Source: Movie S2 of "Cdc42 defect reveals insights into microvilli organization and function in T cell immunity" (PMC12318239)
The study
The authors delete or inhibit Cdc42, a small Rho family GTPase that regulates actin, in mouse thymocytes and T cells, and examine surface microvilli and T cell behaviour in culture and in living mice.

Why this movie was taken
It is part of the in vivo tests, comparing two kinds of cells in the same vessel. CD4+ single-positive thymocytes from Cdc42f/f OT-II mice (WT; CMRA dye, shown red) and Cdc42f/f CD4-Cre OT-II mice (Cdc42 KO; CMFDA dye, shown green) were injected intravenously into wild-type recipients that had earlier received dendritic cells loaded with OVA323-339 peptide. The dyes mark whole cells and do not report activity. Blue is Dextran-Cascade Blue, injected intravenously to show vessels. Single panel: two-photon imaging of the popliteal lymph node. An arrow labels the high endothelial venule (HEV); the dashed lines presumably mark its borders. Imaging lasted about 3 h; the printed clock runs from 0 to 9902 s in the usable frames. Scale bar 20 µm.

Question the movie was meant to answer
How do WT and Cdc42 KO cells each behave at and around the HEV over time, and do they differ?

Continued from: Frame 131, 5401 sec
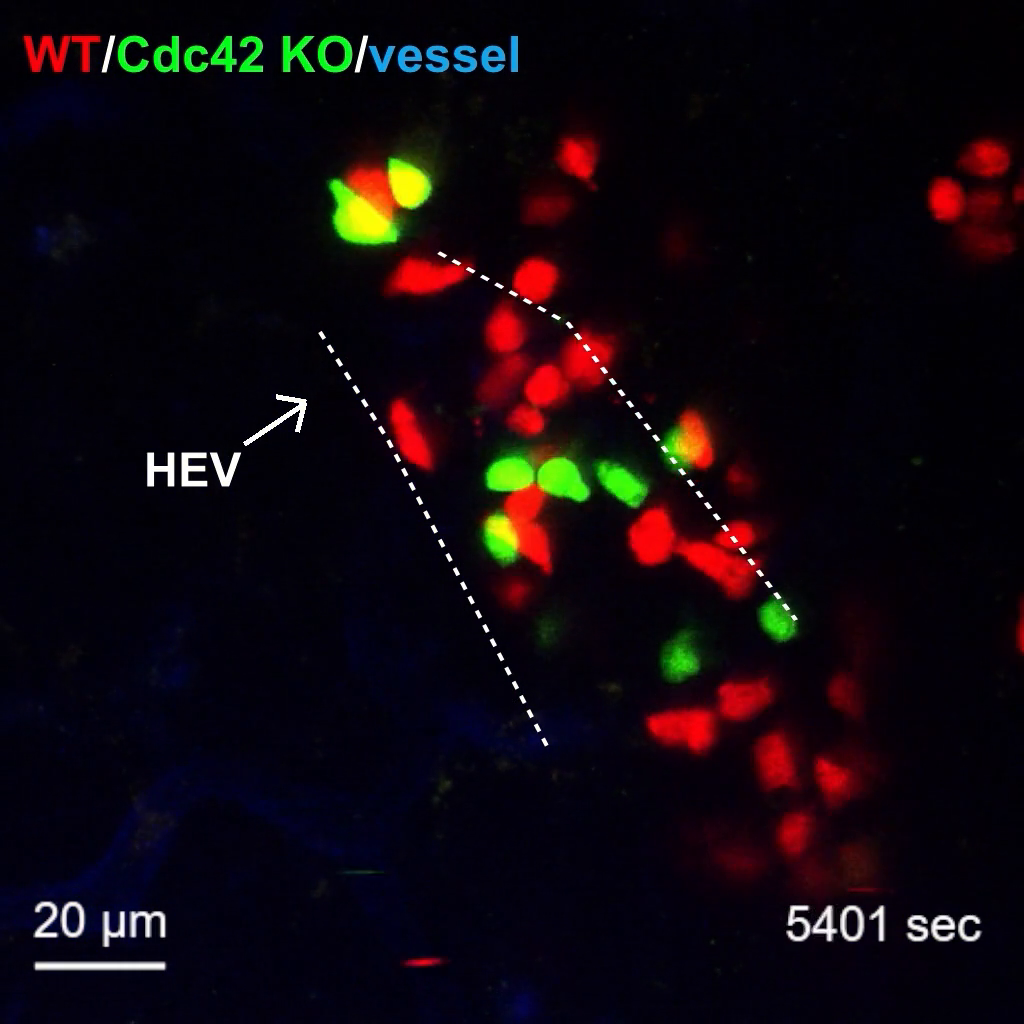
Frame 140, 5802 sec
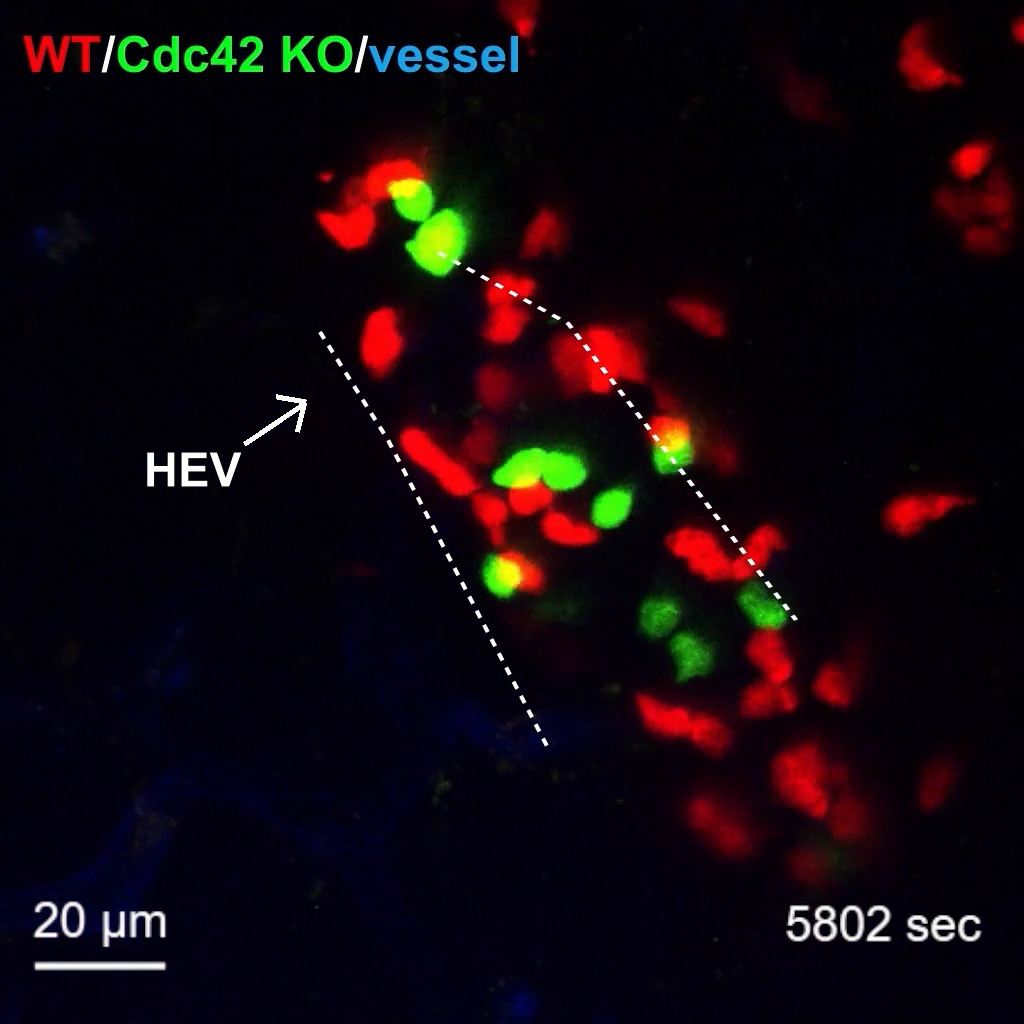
Cells of both genotypes now crawl with a clear front and rear, and WT cells are spreading farther beyond the HEV. At the upper end, a WT cell and a Cdc42 KO cell each travel about 12 µm (roughly 2 µm/min): the WT cell into the HEV toward its left wall, the KO cell onto the start of the right border. At 5501 s each trails a narrow process, probably a uropod still attached behind. This suggests that Cdc42 is not strictly required for polarized crawling, though most mid-HEV KO cells still gain only about 1 to 6 µm.

About 30 µm outside the right border, a tailed WT cell enters the view and moves 10 to 12 µm toward the HEV in 200 s. That fits parenchymal wandering, though another vessel is possible. A dim KO cell appears among the WT cells beyond the lower end from 5601 s, perhaps exited or merely deep. Three KO streaks and one WT streak at 5501 s show both genotypes still arriving.

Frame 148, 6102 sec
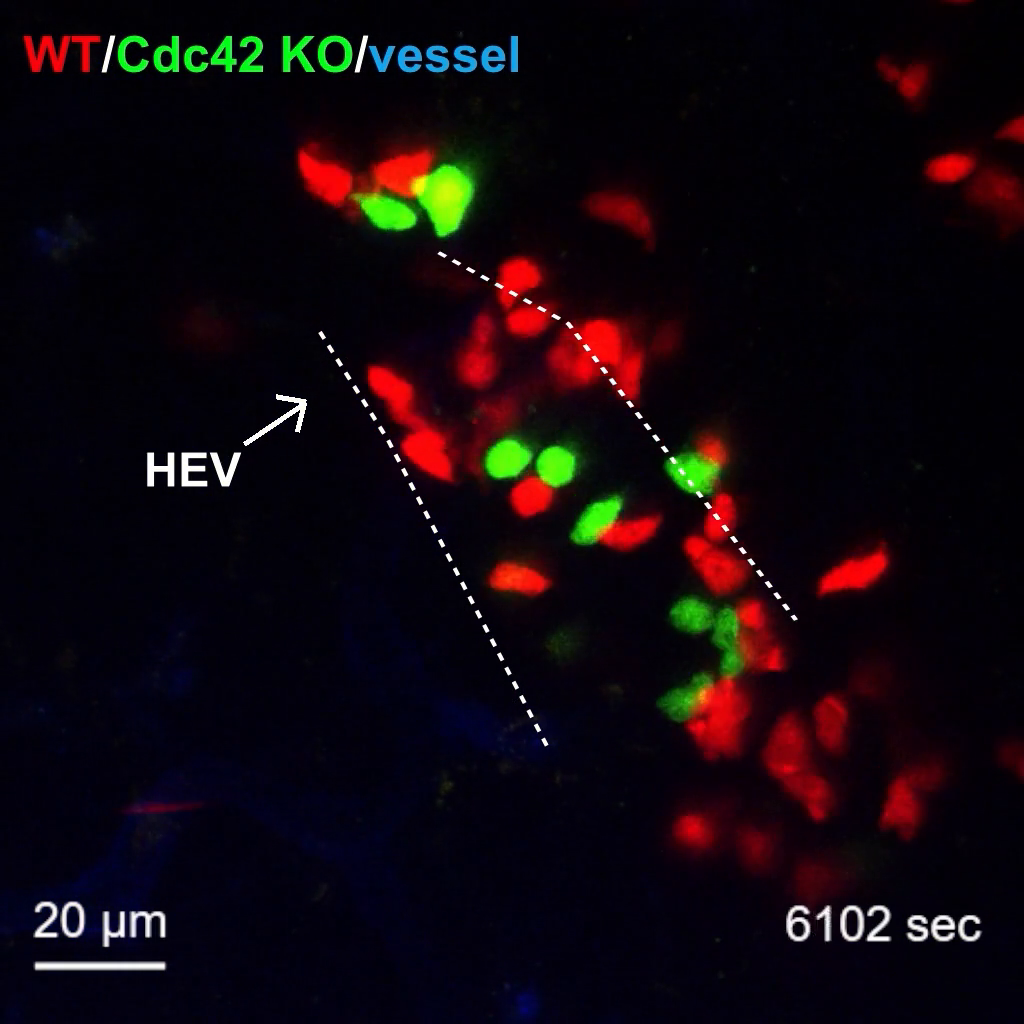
Cells of both genotypes reverse direction at the HEV's upper end, so crawling inward does not commit them to exit there. The Cdc42 KO cell that had reached the right border backs off about 7 µm, drawing out a tapered tail toward the HEV, while a neighbouring WT cell moves 8 to 9 µm the same way. Mid-HEV cells do not share this shift, though local tissue movement may add to it.

The lower KO cells, earlier nearly stalled, now move: one advances about 7 µm, and another leaves the right border inward by a similar distance, elongating. The KO cell near the lower-left wall dims in place by 6002 s and leaves only a faint trace there by 6102 s; its neighbour also fades. Fading without movement suggests a change in depth, not detachment.

Outside the border, one WT cell travels about 20 µm (4 µm/min) along the vessel and the tailed one nears the HEV by about 14 µm, the fastest movements here. Streaks of both genotypes at 5902 s show cells still passing in the blood.

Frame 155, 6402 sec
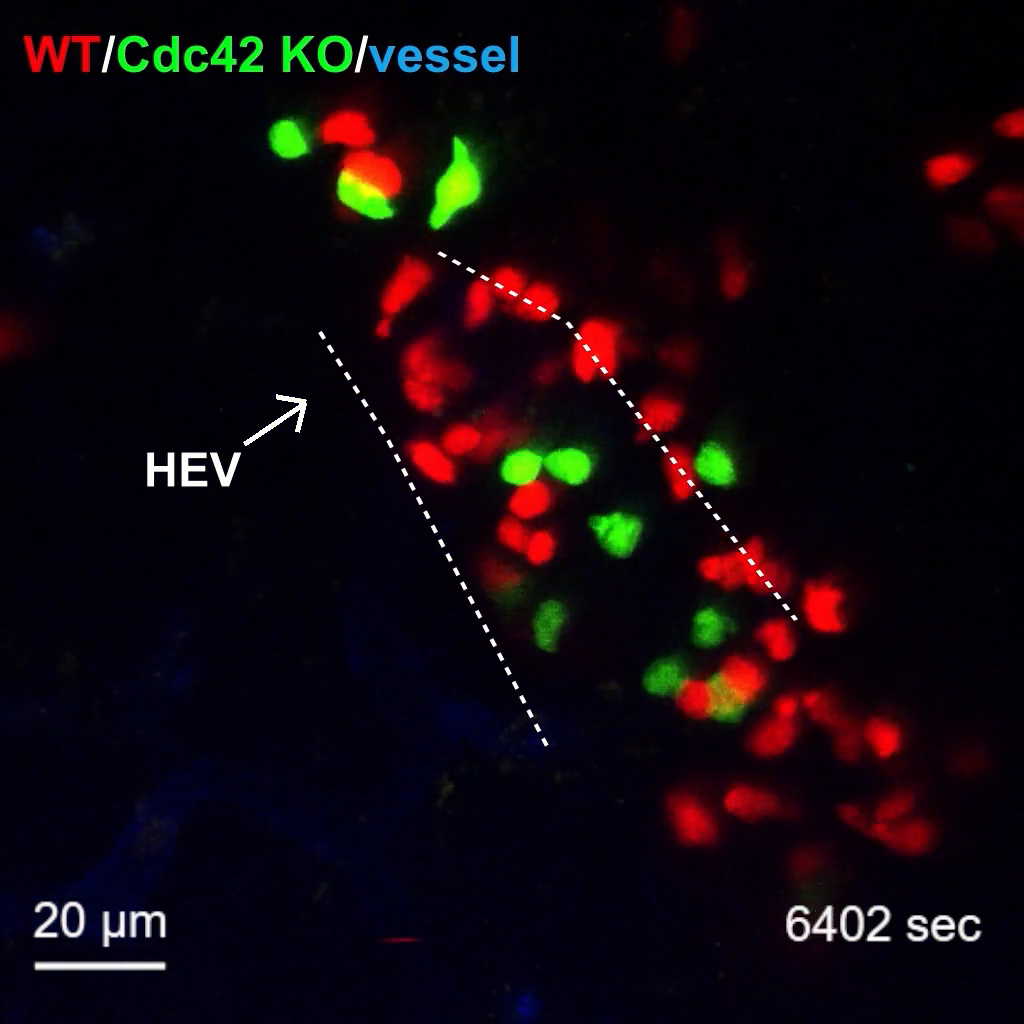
WT cells show the clearest directed crawling in this interval, and it runs back up the vessel. One leaves its neighbour on the left wall and travels about 16 µm (3 µm/min) toward the HEV's upper end. It trails a narrow tail, probably a uropod, so the front faces out of the HEV. Dimmer WT cells then appear in the space it left, probably from another depth.

Most Cdc42 KO cells deform more than they travel. The mid-HEV pair shifts only about 2 µm, and the KO cell below becomes lobed while gaining 3 to 4 µm. At the upper end, one becomes a two-pointed spindle almost in place. One lower KO cell is an exception, moving about 8 µm into the WT cluster, and the KO cell at the right border now lies just outside the line, possibly exiting.

Of the two KO cells that faded near the lower-left wall, one brightens again in place while the one closer to the wall stays a faint trace, which fits slow movement in depth by cells that never let go. The tailed WT cell reaches the border's lower end and rounds up, while a new round KO cell appears at the upper end.

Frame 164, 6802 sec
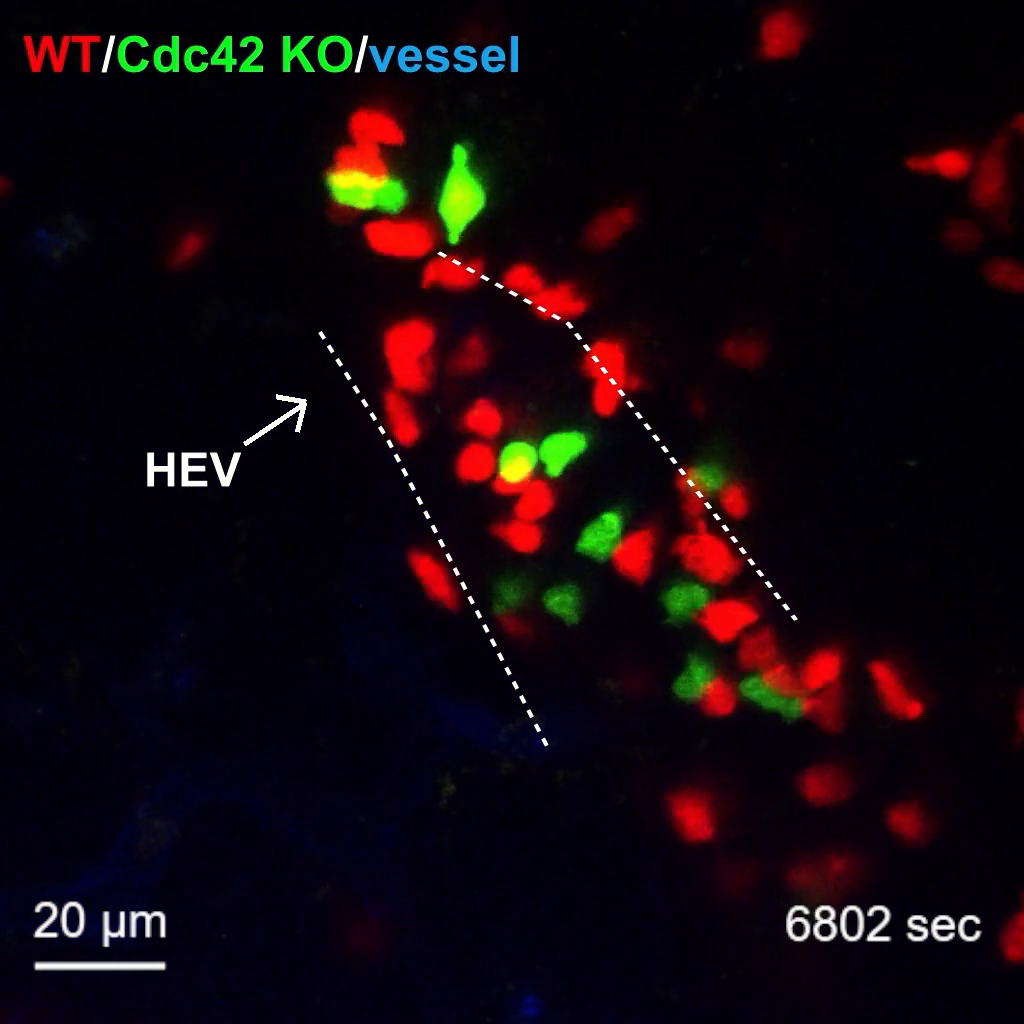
WT cells keep crawling along both walls, and one crosses the drawn border inward, which weakens any reading of that line as a one-way exit. This WT cell starts outside the border's lower end and travels about 15 µm into the HEV, mostly after 6602 s (roughly 3 µm/min). It may be moving around the wall at another depth. On the left, one WT cell creeps about 8 µm up the wall; another appears just beyond that border by 6802 s, either exiting or rising into focus.

Cdc42 KO cells again show mixed motility. The round one at the upper end elongates and moves 12 to 17 µm to join another KO cell, while the spindle-shaped one stays anchored. The mid-HEV pair presses together and separates with little net travel. The KO cell outside the right border dims almost in place, probably changing depth.

A bright, round KO cell at the lower right at 6702 s is gone by 6802 s, which fits brief arrest followed by release, though a depth change is possible.

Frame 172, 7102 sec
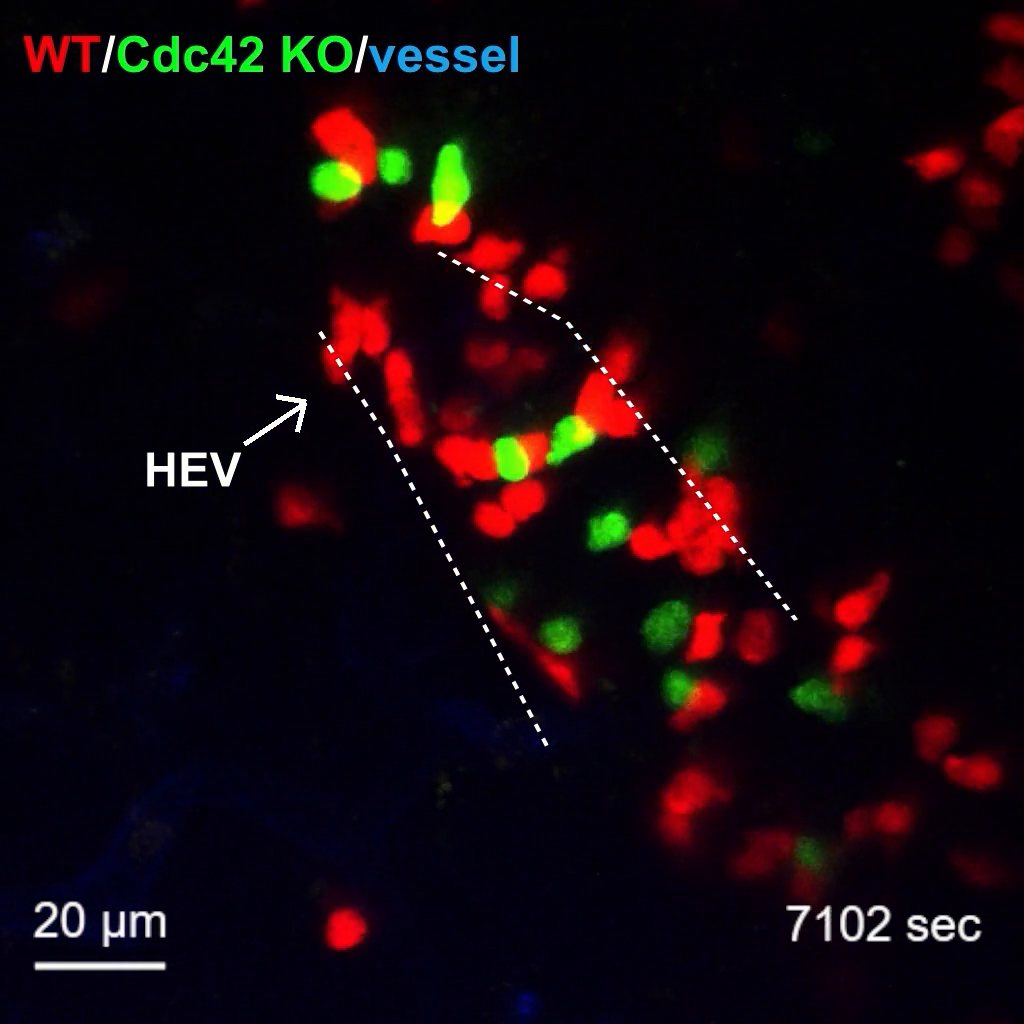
The clearest departure from the HEV's left side so far is by a WT cell. It starts just beyond the left border and crawls about 23 µm away in 300 s (4 to 5 µm/min), in every step, changing shape throughout. Its path crosses the capillary that runs beside the HEV and continues past it, which fits parenchymal migration. Its crossing was never seen, so it may have left the HEV or that capillary. On the same wall, another WT cell draws out into a thin strip almost 20 µm long by 7102 s, probably squeezed against or beneath endothelium. The upper WT cell creeps about 9 µm onto the border line.

Cdc42 KO cells mostly remain near their posts. The mid-HEV pair deforms with 1 to 2 µm of net shift, and the two touching KO cells at the upper end separate. One KO cell is more mobile, moving about 7 µm outward past the lower end, where a second, dim KO cell appears from 6902 s. KO cells may therefore leave too, but none matches the WT track.

A new WT cell appears at 6902 s on the left side, far from the HEV beside a capillary, and a WT streak far to the right at 7002 s suggests another perfused vessel there. WT cells outside the borders therefore need not have exited this HEV.

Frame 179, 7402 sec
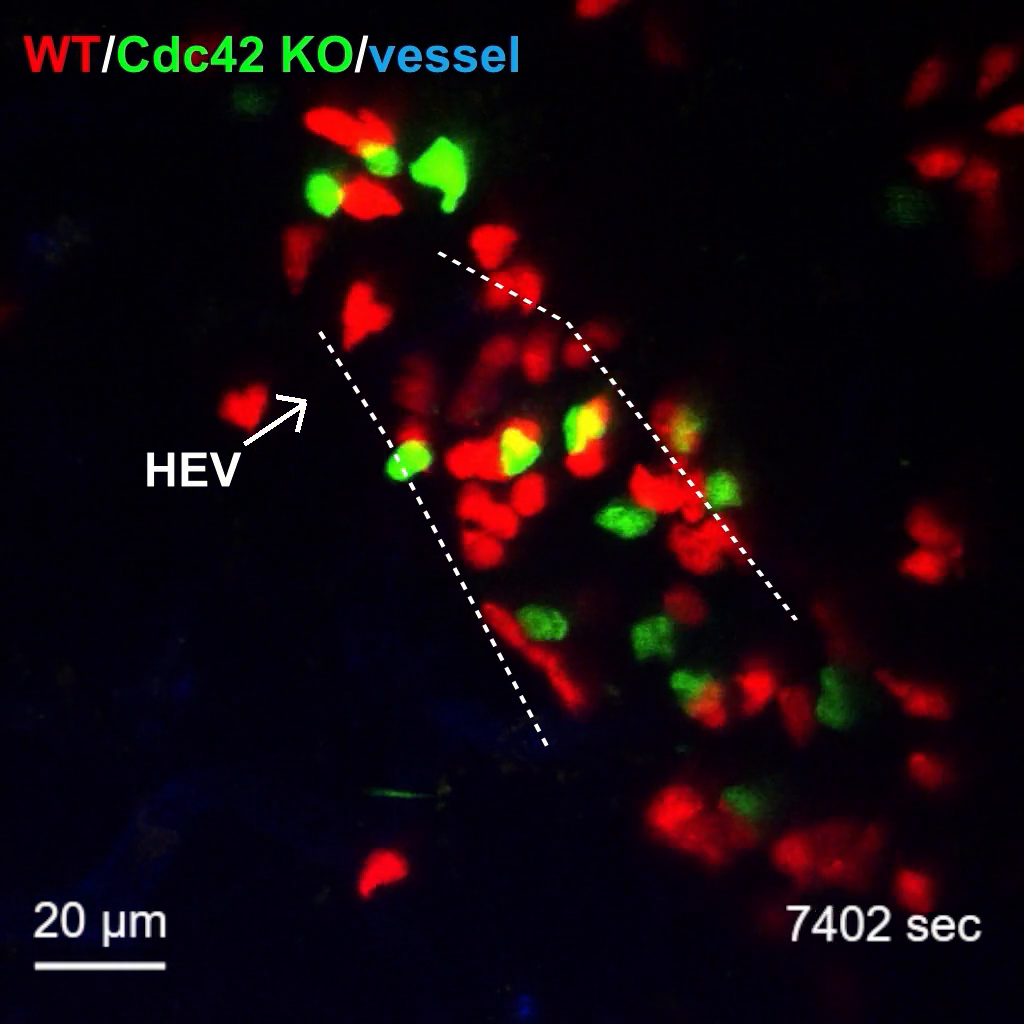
Cdc42 KO cells now show sustained movement beyond the HEV: a dim one past its lower end advances about 13 µm in 300 s (2 to 3 µm/min), mostly after 7202 s. This probably reflects interstitial crawling, but its exit was not seen and another vessel remains possible. Most KO cells inside gain only 2 to 4 µm. The spindle-shaped one at the upper end broadens while its narrow tail stays put, suggesting protrusion without rear release.

WT cells travel farther. One slides about 15 µm down the right wall, thinning against it before joining the cluster; another moves about 16 µm away from the HEV's lower right. The WT cell outside the left wall turns to run alongside the vessel, then pauses after 7302 s. The strip-like WT cell on that wall stays in place, consistent with confinement by endothelium.

A round KO cell appears just outside the left border at 7202 s and is absent at 7302 s; another, or the same one, sits on that border at 7402 s. Both lie where the capillary beside the HEV joins it, so these are more likely cells stopping briefly in the blood stream than cells that have exited. A KO streak at 7402 s shows blood delivery continues.

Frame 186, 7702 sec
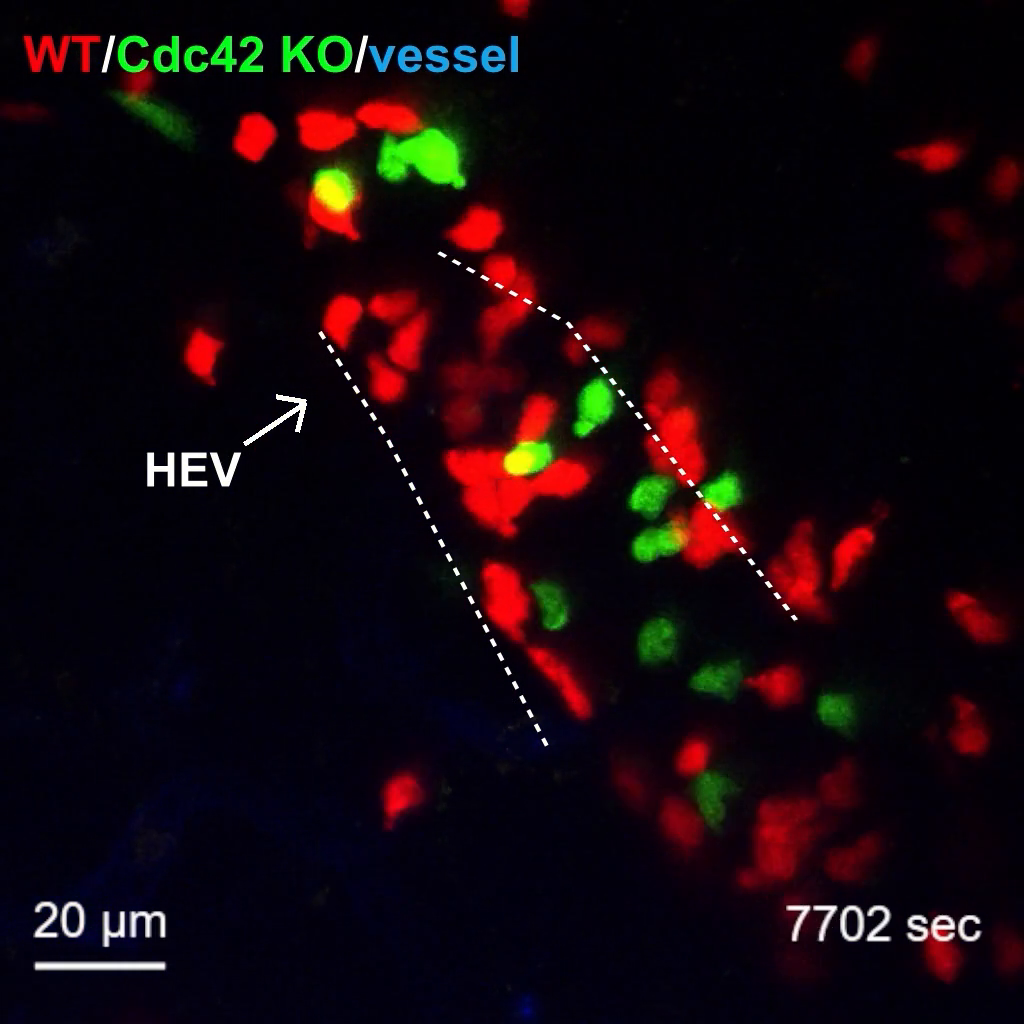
WT cells again cover more ground than Cdc42 KO cells, and their routes around the HEV are not consistently outward. Beyond the right border, two neighbouring WT cells part: one moves about 11 µm away, while the other curves back to within a few micrometres of the HEV, net 12 µm, trailing a thin tail, probably a uropod. Another WT cell probably climbs 15 to 19 µm to that border's lower end. The WT cell outside the left wall resumes, moving 10 µm along the vessel (2 µm/min).

Most KO cells keep deforming while gaining 1 to 5 µm, including those past the lower end, so the earlier KO run was not sustained. The KO cell on the left border is gone by 7502 s, through release or a depth change.

The strip-like WT cell shortens as a broader WT cell appears behind it; it may have been two cells in file. WT cells brighten in the upper HEV, probably entering focus, and WT streaks show continued delivery.

